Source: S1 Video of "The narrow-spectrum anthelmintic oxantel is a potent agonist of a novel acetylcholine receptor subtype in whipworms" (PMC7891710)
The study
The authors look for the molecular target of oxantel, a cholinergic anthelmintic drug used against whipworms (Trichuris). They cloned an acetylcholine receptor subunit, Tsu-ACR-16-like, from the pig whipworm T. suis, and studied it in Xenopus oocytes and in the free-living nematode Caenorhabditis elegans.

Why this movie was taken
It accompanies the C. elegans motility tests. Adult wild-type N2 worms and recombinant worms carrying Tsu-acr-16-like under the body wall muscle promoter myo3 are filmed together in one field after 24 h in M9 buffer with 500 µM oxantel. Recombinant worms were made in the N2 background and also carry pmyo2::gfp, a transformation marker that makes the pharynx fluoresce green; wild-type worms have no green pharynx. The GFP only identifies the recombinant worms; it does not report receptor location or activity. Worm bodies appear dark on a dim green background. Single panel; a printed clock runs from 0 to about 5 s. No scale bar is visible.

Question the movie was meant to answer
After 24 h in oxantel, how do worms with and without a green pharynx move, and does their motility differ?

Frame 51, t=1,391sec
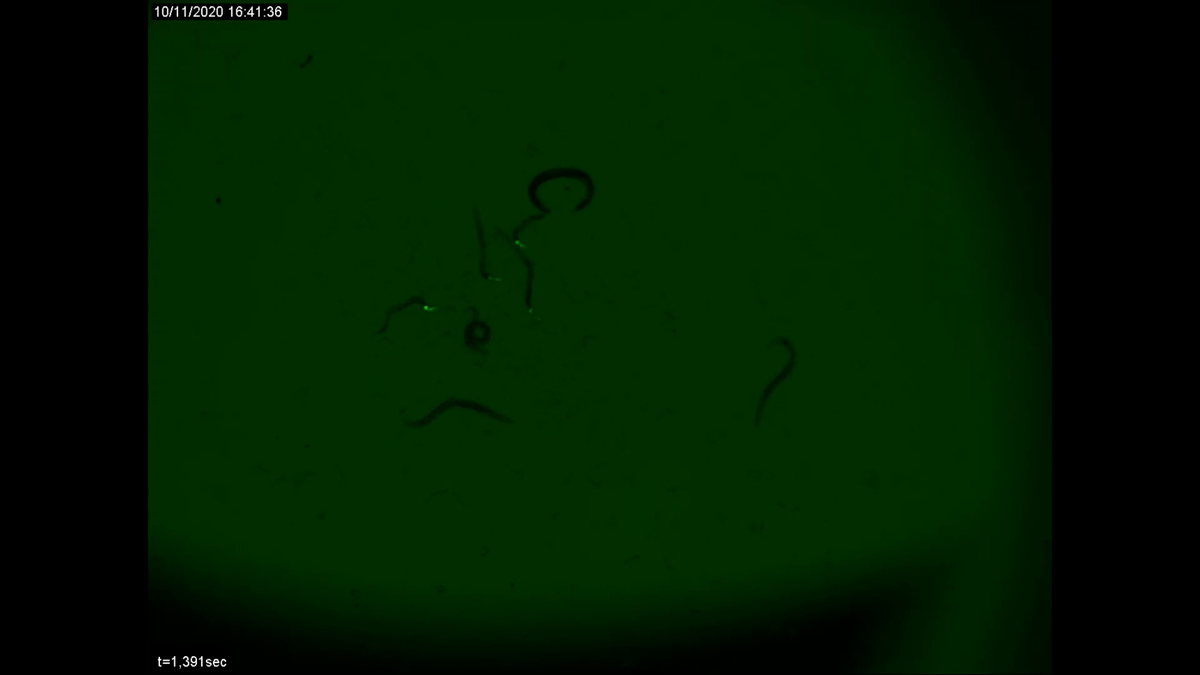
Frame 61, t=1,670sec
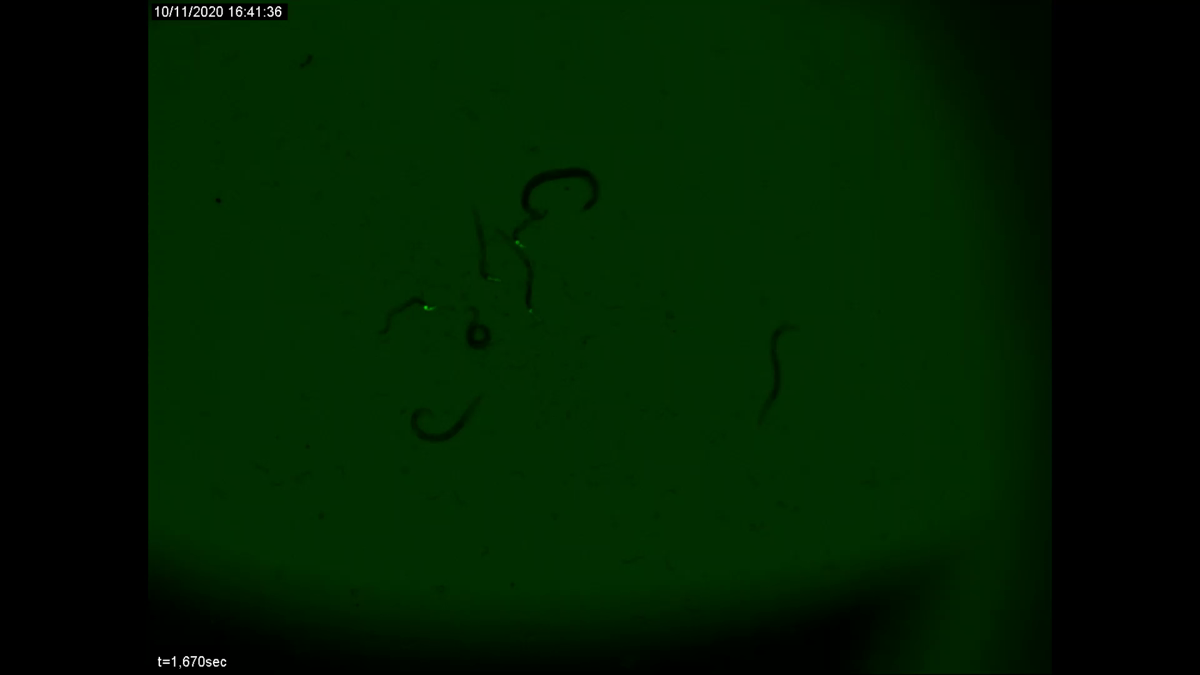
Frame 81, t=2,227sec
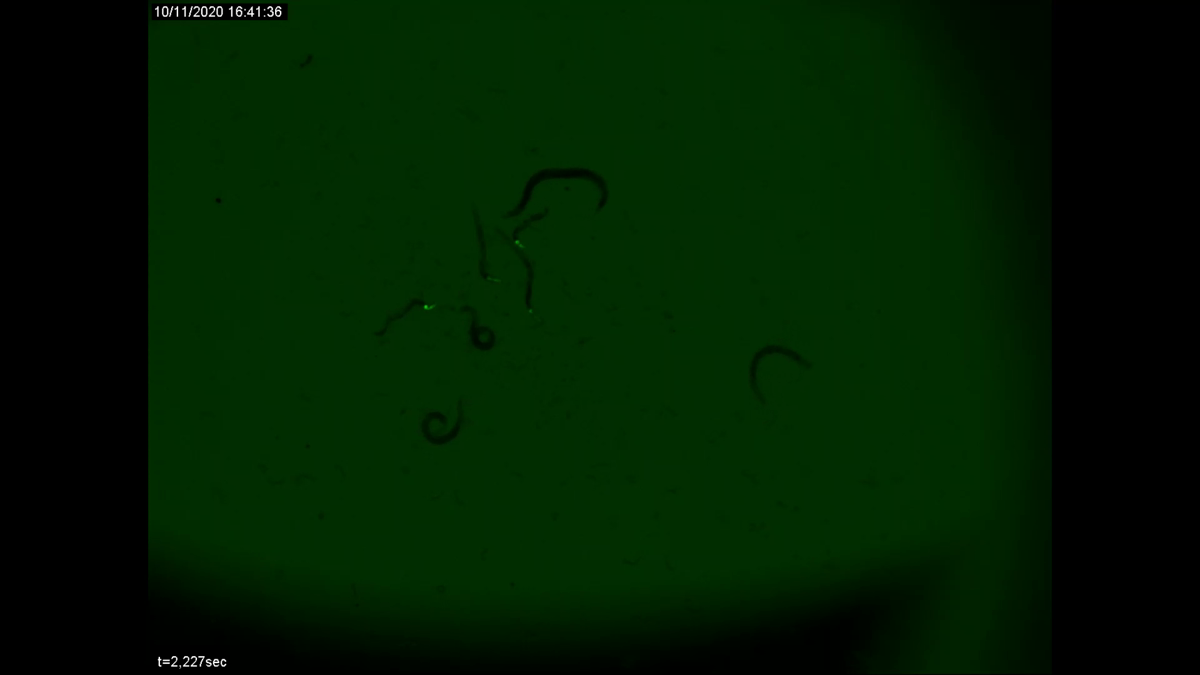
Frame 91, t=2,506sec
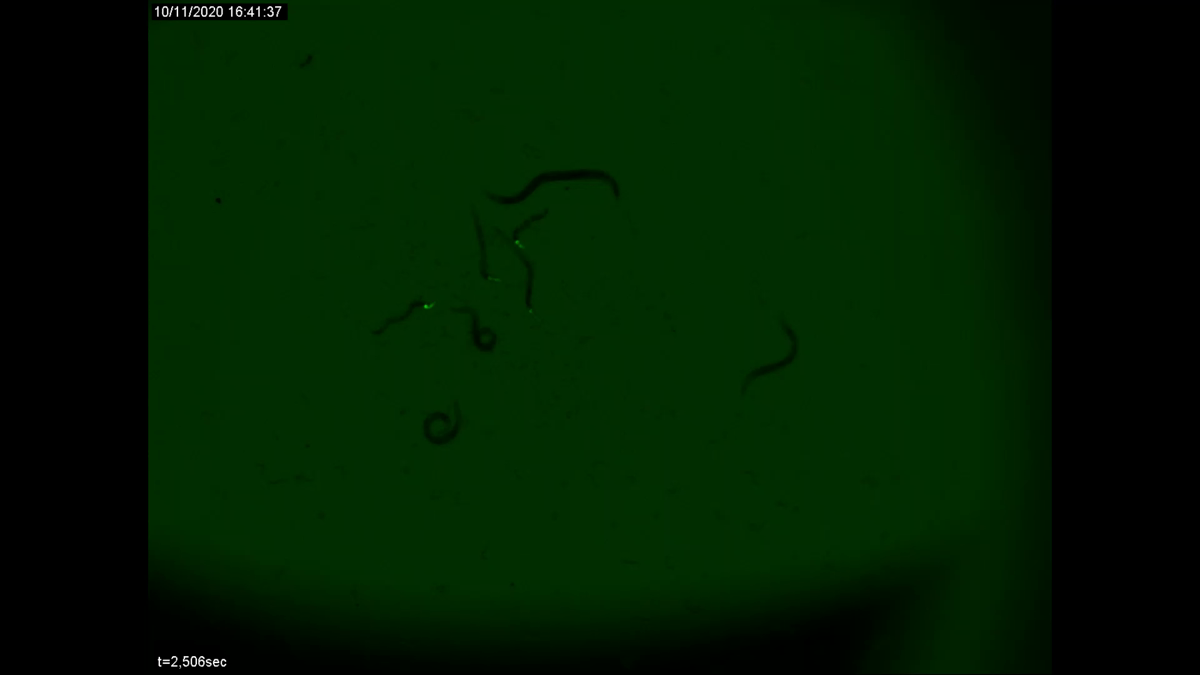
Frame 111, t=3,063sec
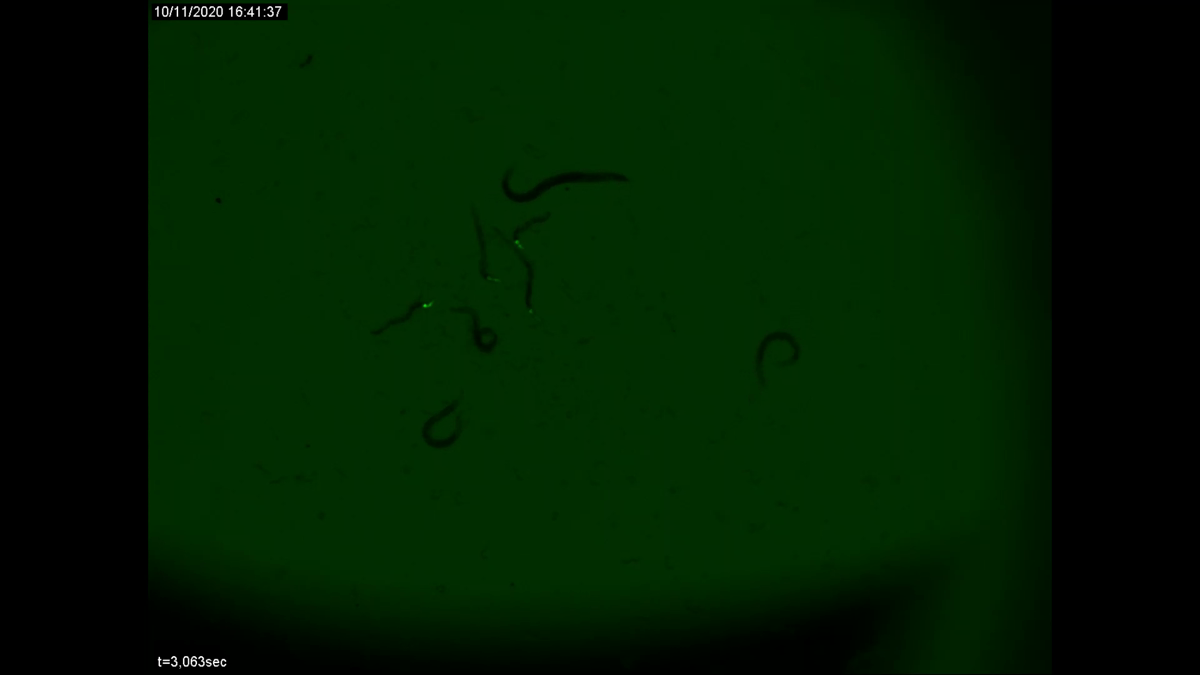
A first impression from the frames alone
The movie contains accidental touch tests, and neither marked worm visibly responds. Frames show one end of the largest wild-type worm reaching the tail of the short marked worm and pressing or lying against it for about 0.7 s. Near the end it reaches the tail tip of a second marked worm. The pharyngeal GFP lies at the other end of each body, so these are tail contacts. Neither worm bends, withdraws or advances. Tail touch normally triggers forward movement through mechanosensory neurons and command interneurons, and touch usually rouses a resting worm. The silence after contact therefore argues, as inference, for failure at the effector (muscle or its drive) rather than quiescent rest. My notes used the first contact only to time the short worm's rear straightening, and the summary left rest open.

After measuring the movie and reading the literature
Chance touches do not test the drugged worms
The end of a swimming worm overlapped the tails of two drugged, nearly still worms in one short film; neither escaped promptly, but one slowly changed shape before and after, and an untouched marked worm bent more, so the film cannot show that muscles fail to answer touch.

The tests that would make this a touch experiment are missing: no evidence that bodies share a plane, no measured force, no touched drug-free or wild-type worm, and no second movie. What remains is two overlap events on two of four marked worms.

In 0 of 2 events is there a prompt escape. The end of the largest wild-type worm overlaps the tail half of the short marked worm for about 0.7-0.8 s, and abuts the tail tip of the near-straight worm for only about 0.2 s, after which the file ends in about half a second. The short worm's head moves no more than 0.3 px from before contact until well after it. The straight worm's tail moves less than 0.3 px; its mid-body moves 0.9 px, which is close to the 0.2-0.7 px wander of two fixed spots and reverses a movement already made before contact.

The claim that neither worm bends is wrong for one of the two. The short worm was straightening before contact, its arch falling from 7.7 to 5.5 px, and reached 4.4 px by frame 85. About 0.7 s after contact ended, its rear and middle shifted 3-5 px while well-matched debris stayed still. This was its largest quick change, so a delayed response cannot be excluded, nor can a push by the wild-type worm passing close above. Spontaneous slow movement is the simpler reading, because the left marked worm, never within 15 px of a wild-type body in the sampled frames, bends by 10-15 px, rear first. The fourth marked worm hardly moves, apart from 2.5 px at one rear column.

So at least some marked bodies still bend. A complete block at the muscle is not shown for either overlapped worm, though weakened muscle is plausible. Contact is not shown either: the sweep left the short worm's tail displaced by less than about 1 px, as different depths, a light brush or a stuck tail would. Even a proven touch without response would not separate failed sensing, failed command neurons, failed muscle or rest.

The paper already reports the slowed recombinants in its text, Fig 8 and S3 Fig and, in the passages read, no touch test. The nearest paper opened, on levamisole, says prodding is the traditional way to judge paralysis. A confirmed failure here would therefore be an expected feature of cholinergic paralysis. Nothing new is established. A calibrated tail touch in treated and untreated recombinants, filmed for longer, would settle it.

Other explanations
1. Touch was felt and muscle or its drive failed (first reader): about 0.10. For: receptor under a body-wall-muscle promoter and recombinant motility inhibited about 80%. Against: marked worms still bend; force and sensation unproven.
2. Weak, delayed response in the short worm at 2.84-3.34 s: about 0.07, 1 of 2 events at most. For: largest bend of that worm follows contact, debris still. Against: begins about 1.4 s after contact began; slow bending preceded it; the untouched left worm bends more.
3. Passive push by wild-type wake: about 0.05. For: the large worm's bend passed close above the short worm around frames 109-125. Against: well-matched debris patches did not shift, although none lay between the two bodies.
4. Quiescent rest: about 0.03. Wild type in liquid alternates swimming and quiescence (abstract); the movie cannot separate this from paralysis.

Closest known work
Nearest opened: PMC8049432 (passages). It states that levamisole sensitivity was traditionally scored on plates by prodding animals to assess paralysis. Same: a cholinergic agonist and a movement response to touch. Different: levamisole, native receptors, deliberate prodding. Left as new: only two uncalibrated overlaps in oxantel with a whipworm receptor, which prove nothing about touch.
PMC7891710 (passages opened): same worms and drug, reduced thrashing, no touch test found. PMC5931475 (passages opened): parasite subunit under Pmyo-3 raises sensitivity to levamisole and pyrantel in thrashing; no oxantel touch test in the passages. PMC8308736 (passages opened): T. muris oxantel receptor in oocytes. PMC7252308 (opened): paralysis scored by body movement. PMC10486475 (passage opened): prolonged levamisole and muscle adaptation. PMC2834598 (opened, search words matched only references) and PMC7478975 (abstract only): episodic swimming and rest.

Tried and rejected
Box frame-differences were dominated by compression steps about every 30 frames and wild-type overlap. First GFP threshold missed two dim heads; a check and the column part of a check failed on a wrong background slice and were redone. Straight worm's GFP x is too weak to trust. Isolated spikes at frames 51, 79, 85 and 149 were treated as overlap or segmentation faults. Two of four fixed-spot controls failed (no dark pixels in some frames, or crossed by the wild-type worm). Some debris patches matched poorly (0.4-0.5) and were ignored. Head contact of the left marked worm by the coiled wild type was tested and rejected: gap 15 px or more at the lower threshold. The narrow claim in my first draft that the straight worm held to 0.3 px applies to its tail only; its mid-body moved 0.9 px. Clock gap 3.565 to 3.788 s, frames 129-131, falls after the late bend.

